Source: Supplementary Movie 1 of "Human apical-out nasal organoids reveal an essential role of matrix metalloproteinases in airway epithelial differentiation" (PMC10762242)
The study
The authors grow progenitor cells from the nasal lining of patients with chronic rhinosinusitis inside a defined hydrogel of type I collagen, alginate and hyaluronic acid. They follow the cultures through a growth stage (to Day 10) and then a differentiation stage (Days 11 to 24), to study how airway epithelial cells and the surrounding matrix affect each other.

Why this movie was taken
It is part of the basic description of the culture system and belongs to the growth stage, in growth medium, with no inhibitor described. It is a single-panel, greyscale, transmitted-light time-lapse from a live-cell imaging microscope (Lux3 FL), with no fluorescent marker. The printed clock runs from 0 to 6 d 22 h 12 min; the exact culture day at clock zero is not stated. Scale bar 200 µm. The paper does not identify the individual round or dark objects in the first frame, so they should not be assumed to be cells.

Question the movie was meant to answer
How do the shape, size and arrangement of nasal progenitor cells in this gel behave over time during the growth stage?

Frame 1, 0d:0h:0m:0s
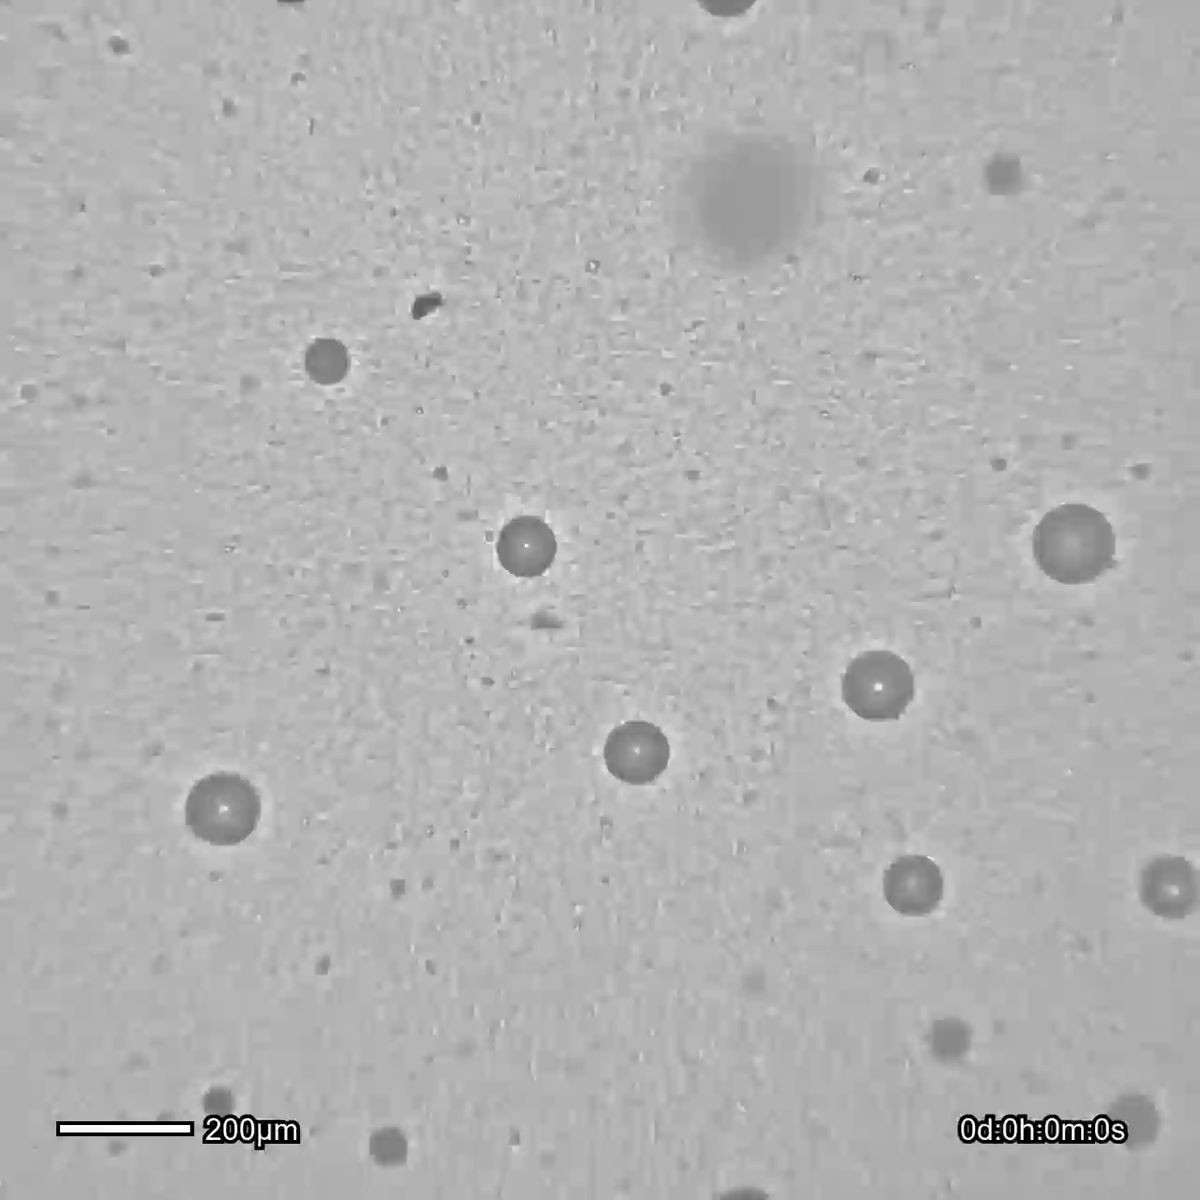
Nasal basal progenitors, the stem-like cells that renew the airway lining, have been dispersed in a soft three-dimensional gel. Type I collagen can offer them integrin-binding sites and fibres to pull on, hyaluronic acid can engage CD44, and alginate adds a mostly non-adhesive scaffold. In the nose these cells sit on a basement membrane, divide, and replace ciliated and secretory cells. Here they have no ready-made sheet, so growth medium tests whether they survive, divide, spread or migrate through the matrix, and whether they assemble into multicellular structures. Differentiation comes later, so cilia and mucus are not the question yet.

At clock zero the culture shows no recognisable epithelial organisation: there are no elongated cells, branches, lumens or connected clusters. The scattered specks roughly 15–25 µm across, at differing focal depths, are the right size for single rounded progenitors or small clumps, which is how cells look before they have gripped a matrix, though some could be debris. The smooth, almost perfectly circular bodies, about 65–120 µm wide and often with a bright central point, are far too large for single cells. They are probably gas bubbles trapped during gel casting, although compact spheroids cannot be excluded from one frame. Later growth, shape change or disappearance should separate these possibilities.

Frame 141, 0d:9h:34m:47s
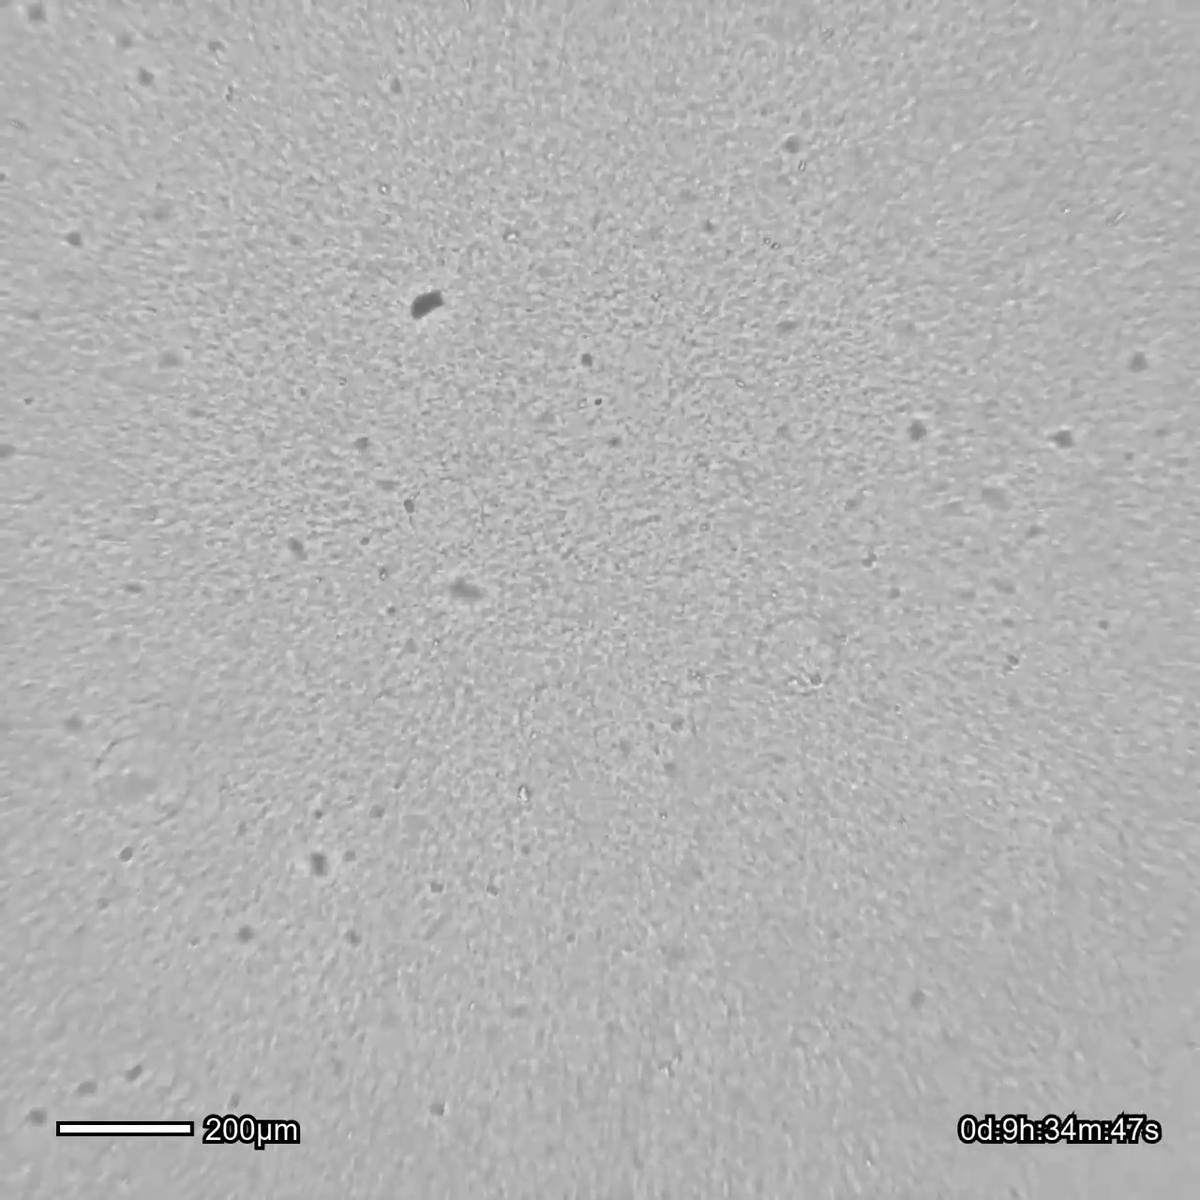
The progenitors have not visibly begun building tissue. Within the first ten minutes the whole gel shifts together by about 130 µm, so this is settling or movement of the culture rather than migration; after that the small, cell-sized specks keep their places and compact shapes, with no clear protrusions, elongation or clustering. One dark upper-left clump does not follow the gel, so it is probably dirt in the light path rather than a cell. The stillness probably reflects a lag in which dissociated cells rebuild surface adhesion receptors and cytoskeletal tension before they can pull on collagen or re-enter the cell cycle. Transmitted light cannot show those steps, and some specks may be dead cells or debris.

The large spheres swell over the first 1.5 hours, the biggest from about 120 to 170 µm, then shrink and are gone by 9.5 hours, the smaller ones generally first. Spheroids would not inflate and vanish this way without leaving cell remains, so this strongly supports gas bubbles. Warming probably drove gas out of solution, before it redissolved into the medium. One bubble leaves a faint ring, probably an imprint in the set gel rather than an epithelial lumen. Cells could later encounter such a local defect in the matrix.

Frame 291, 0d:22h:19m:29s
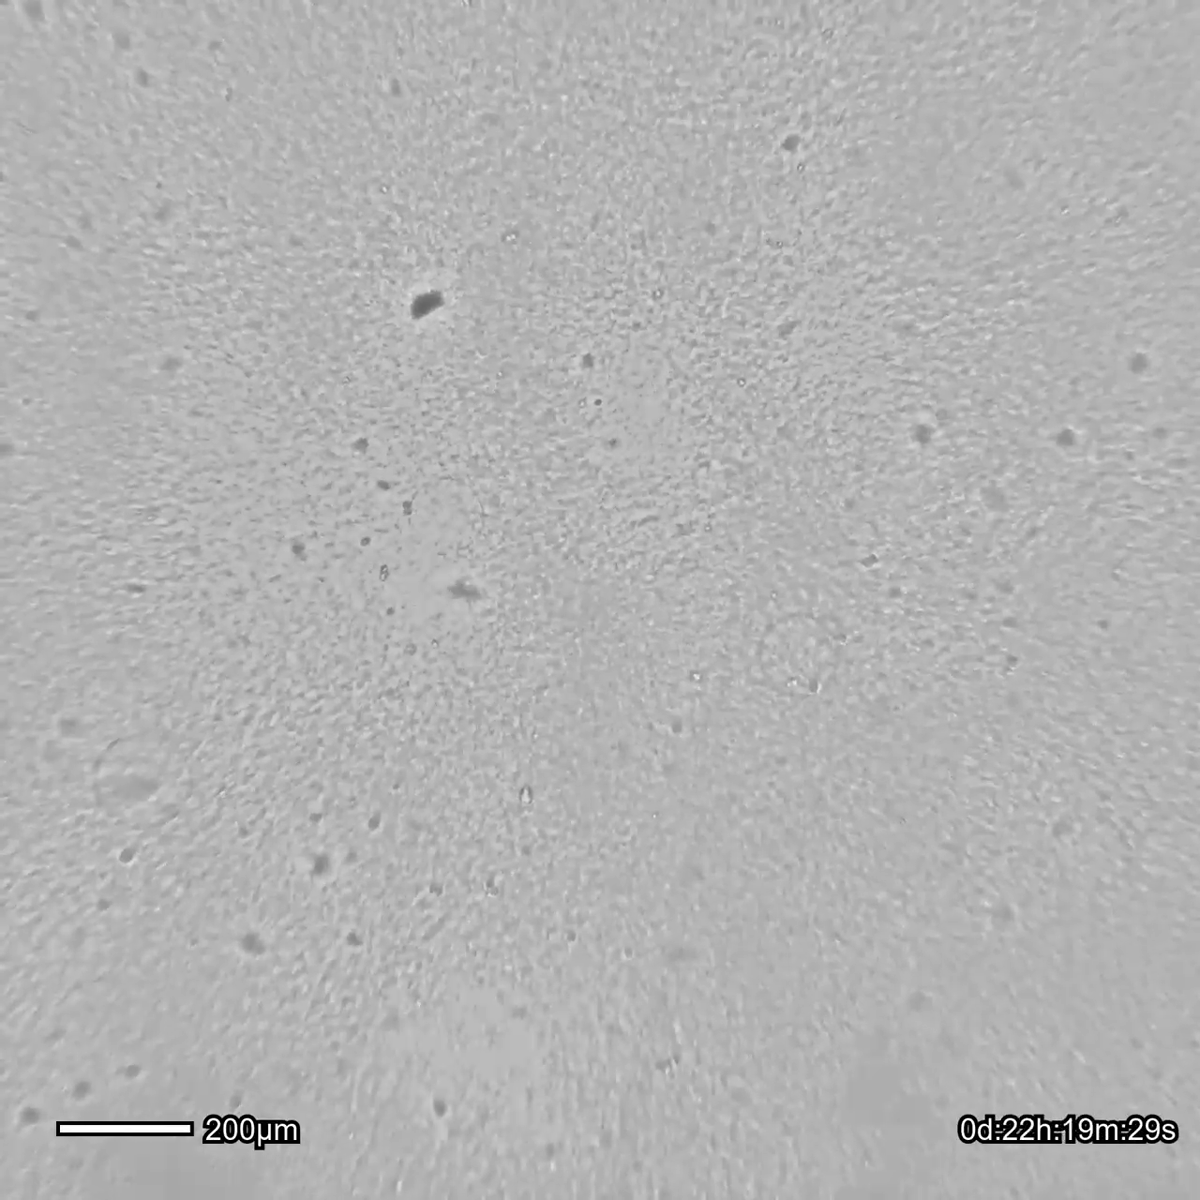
The progenitors are still in their lag, with the first hints of activity in individual cells but no tissue building. Most specks stay single, compact and in place over nearly 13 hours, with no long protrusions, convincing divisions or clusters. A few in the lower left region behave differently: one becomes a clearer, slightly elongated body by about 13 hours, a dark clump nearby changes outline repeatedly, and another shifts by roughly 15 µm late in the interval. Neighbours hold still, so whole-gel drift does not explain this. Probably some live cells are rebuilding cortical tension and testing local collagen contacts, although rotation or a change in focal depth could look similar.

The matrix shows no large-scale remodelling: faint rings about 100 µm wide persist where bubbles sat, two rather than the one I noted earlier, supporting imprints in a set gel. The newly smooth patches probably reflect video compression, not matrix digestion.

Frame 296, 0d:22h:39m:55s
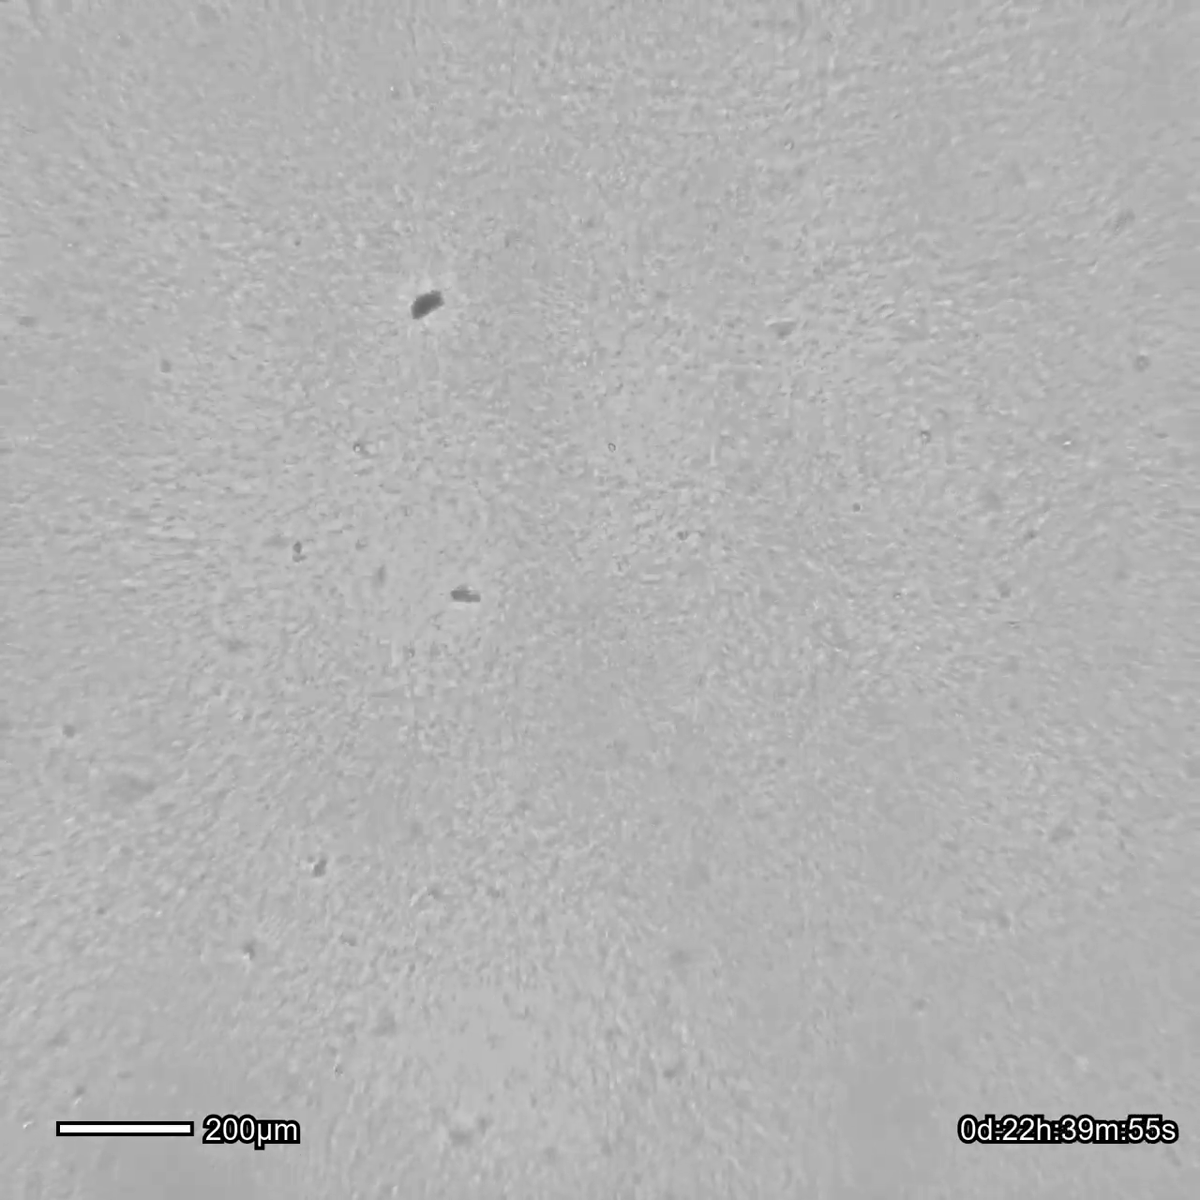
The progenitors probably did nothing new in these 20 minutes; what changed is most likely which depth of the culture is in focus. Many specks fade, sharpen or turn from dark spots into small bright-centred ones across the whole field at once, while those still traceable keep their positions to within a few micrometres. Death, migration or matrix digestion would be patchier and slower, and migration would displace cells. A refocus or small vertical shift of the gel fits better, possibly during culture handling such as a medium change.

The cells therefore appear spread through depth, each still isolated, with no long protrusions or clusters. One blurred speck left of centre now resolves into two touching parts, possibly a cell pair, but no division was seen. The fading of the faint rings, of which only a blurred trace remains toward the lower left, is not evidence that the gel healed. My earlier hints of cell activity also need caution, since the specks' appearance depends strongly on focus.

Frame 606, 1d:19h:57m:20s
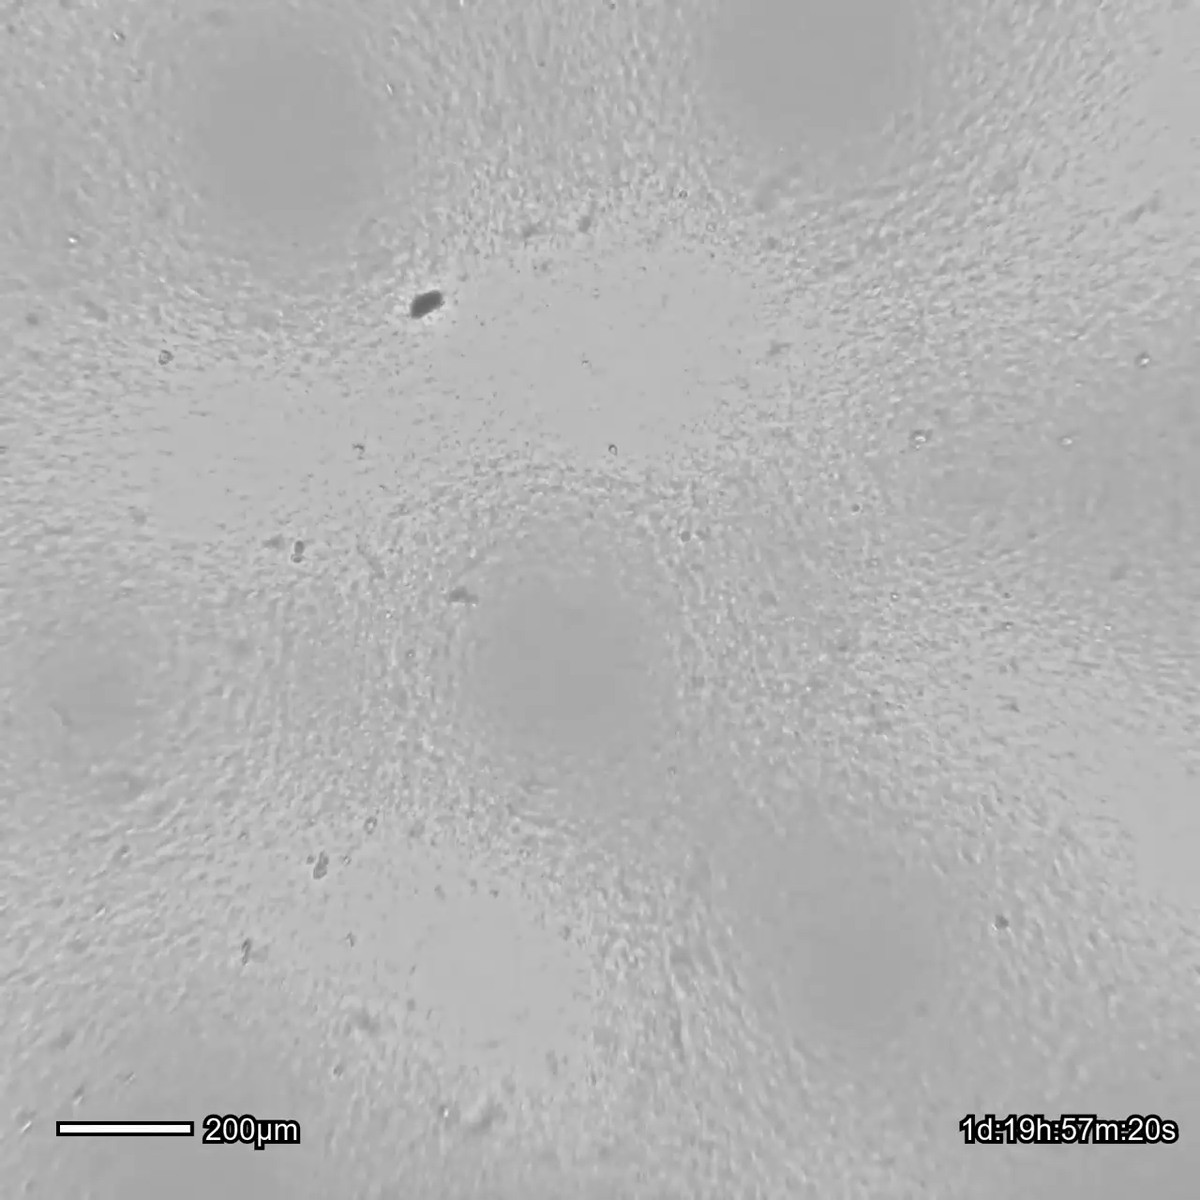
The progenitors remain mostly isolated and stationary over these 21 hours, but a few now look like small doublets or clumps. The two-part body left of centre stays paired with clearer lobes, another toward the lower left shows several rounded lobes, and one speck right of centre has become broader and lobed. These could be first divisions, with daughters staying attached as epithelial cells often do, but I see no division directly, and sharper contrast could reveal lobes already there. No long protrusions appear.

The broad dark areas, roughly 300 µm wide, are probably not organoids. They emerge over about the first 10 hours and then largely hold, without cellular outlines. If cells were contracting collagen into these foci, embedded specks should be drawn inward, yet they barely move. Uneven illumination, perhaps from lid condensation after handling, fits better; gel-surface swelling or buckling remains possible. The adjoining smooth bright areas therefore do not show matrix digestion.

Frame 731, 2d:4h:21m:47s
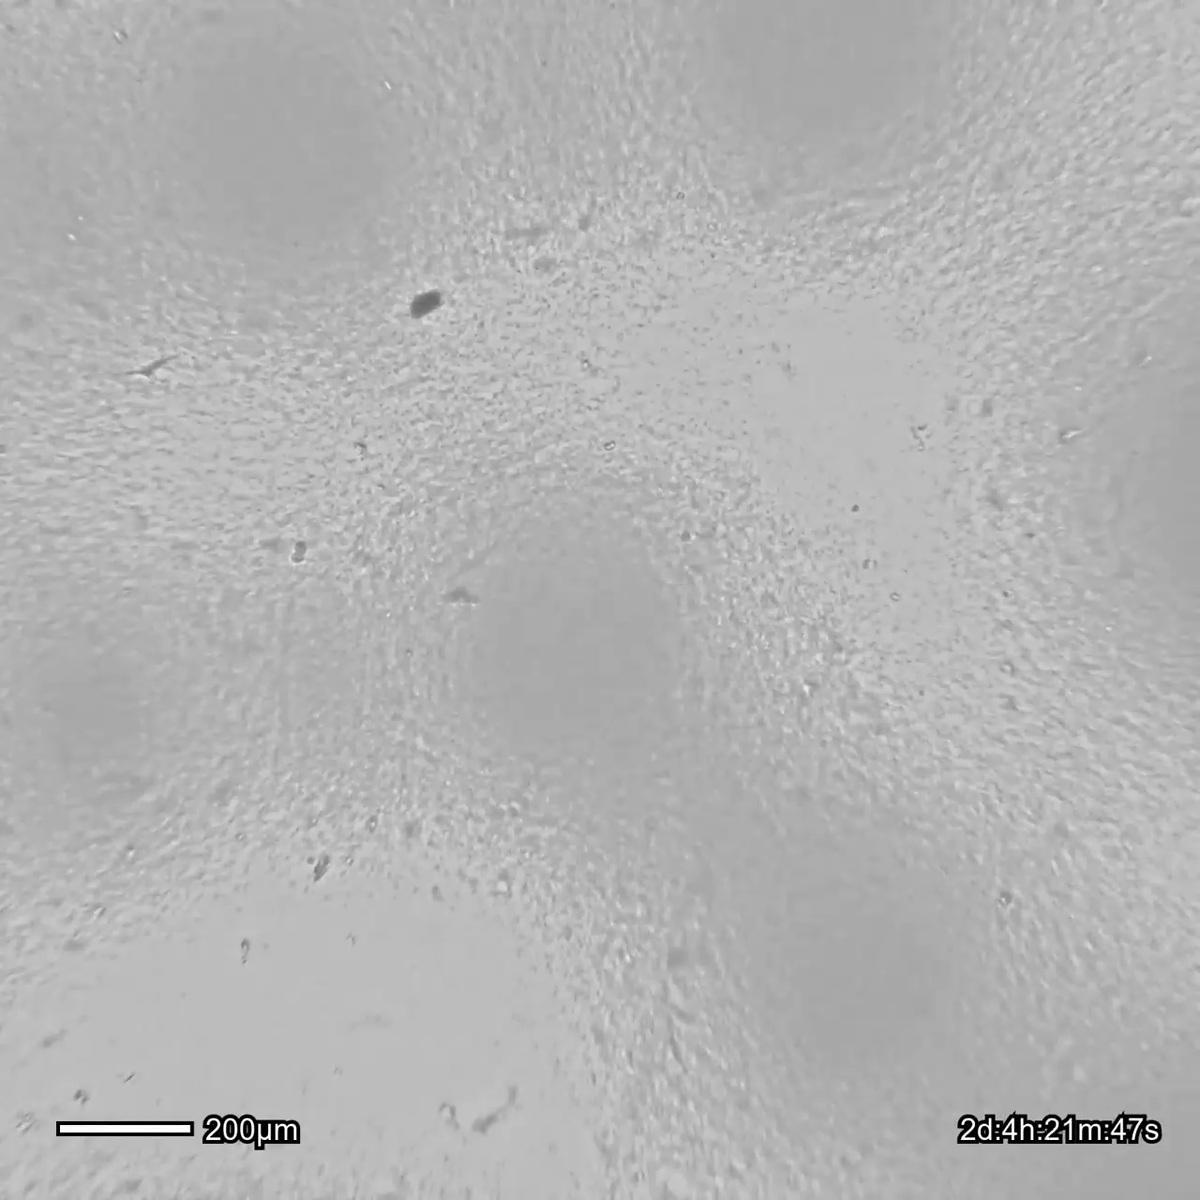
Some progenitors now leave their rounded state and begin to spread, the first convincing sign that live cells are engaging the gel. In the upper left, a compact body about 20 µm across starts to lengthen by about 2d 2h and ends as a spindle with tapered processes, roughly 70 µm long. Right of centre, one rounded cell gains a thin extension and the lobed body becomes irregular, while many others stay compact, so activation is asynchronous. Probably integrins are gripping collagen while actin pushes processes outward and myosin pulls on the fibres. Without markers, a contaminating fibroblast is also possible. The two-part body left of centre stays paired, with no division seen.

The dark areas are now even less likely to be tissue or buckled gel: the right-hand one shifts abruptly and the lower-left one vanishes within about 70 minutes, while nearby cells hold position. Condensation droplets merging or running on the lid would explain this.

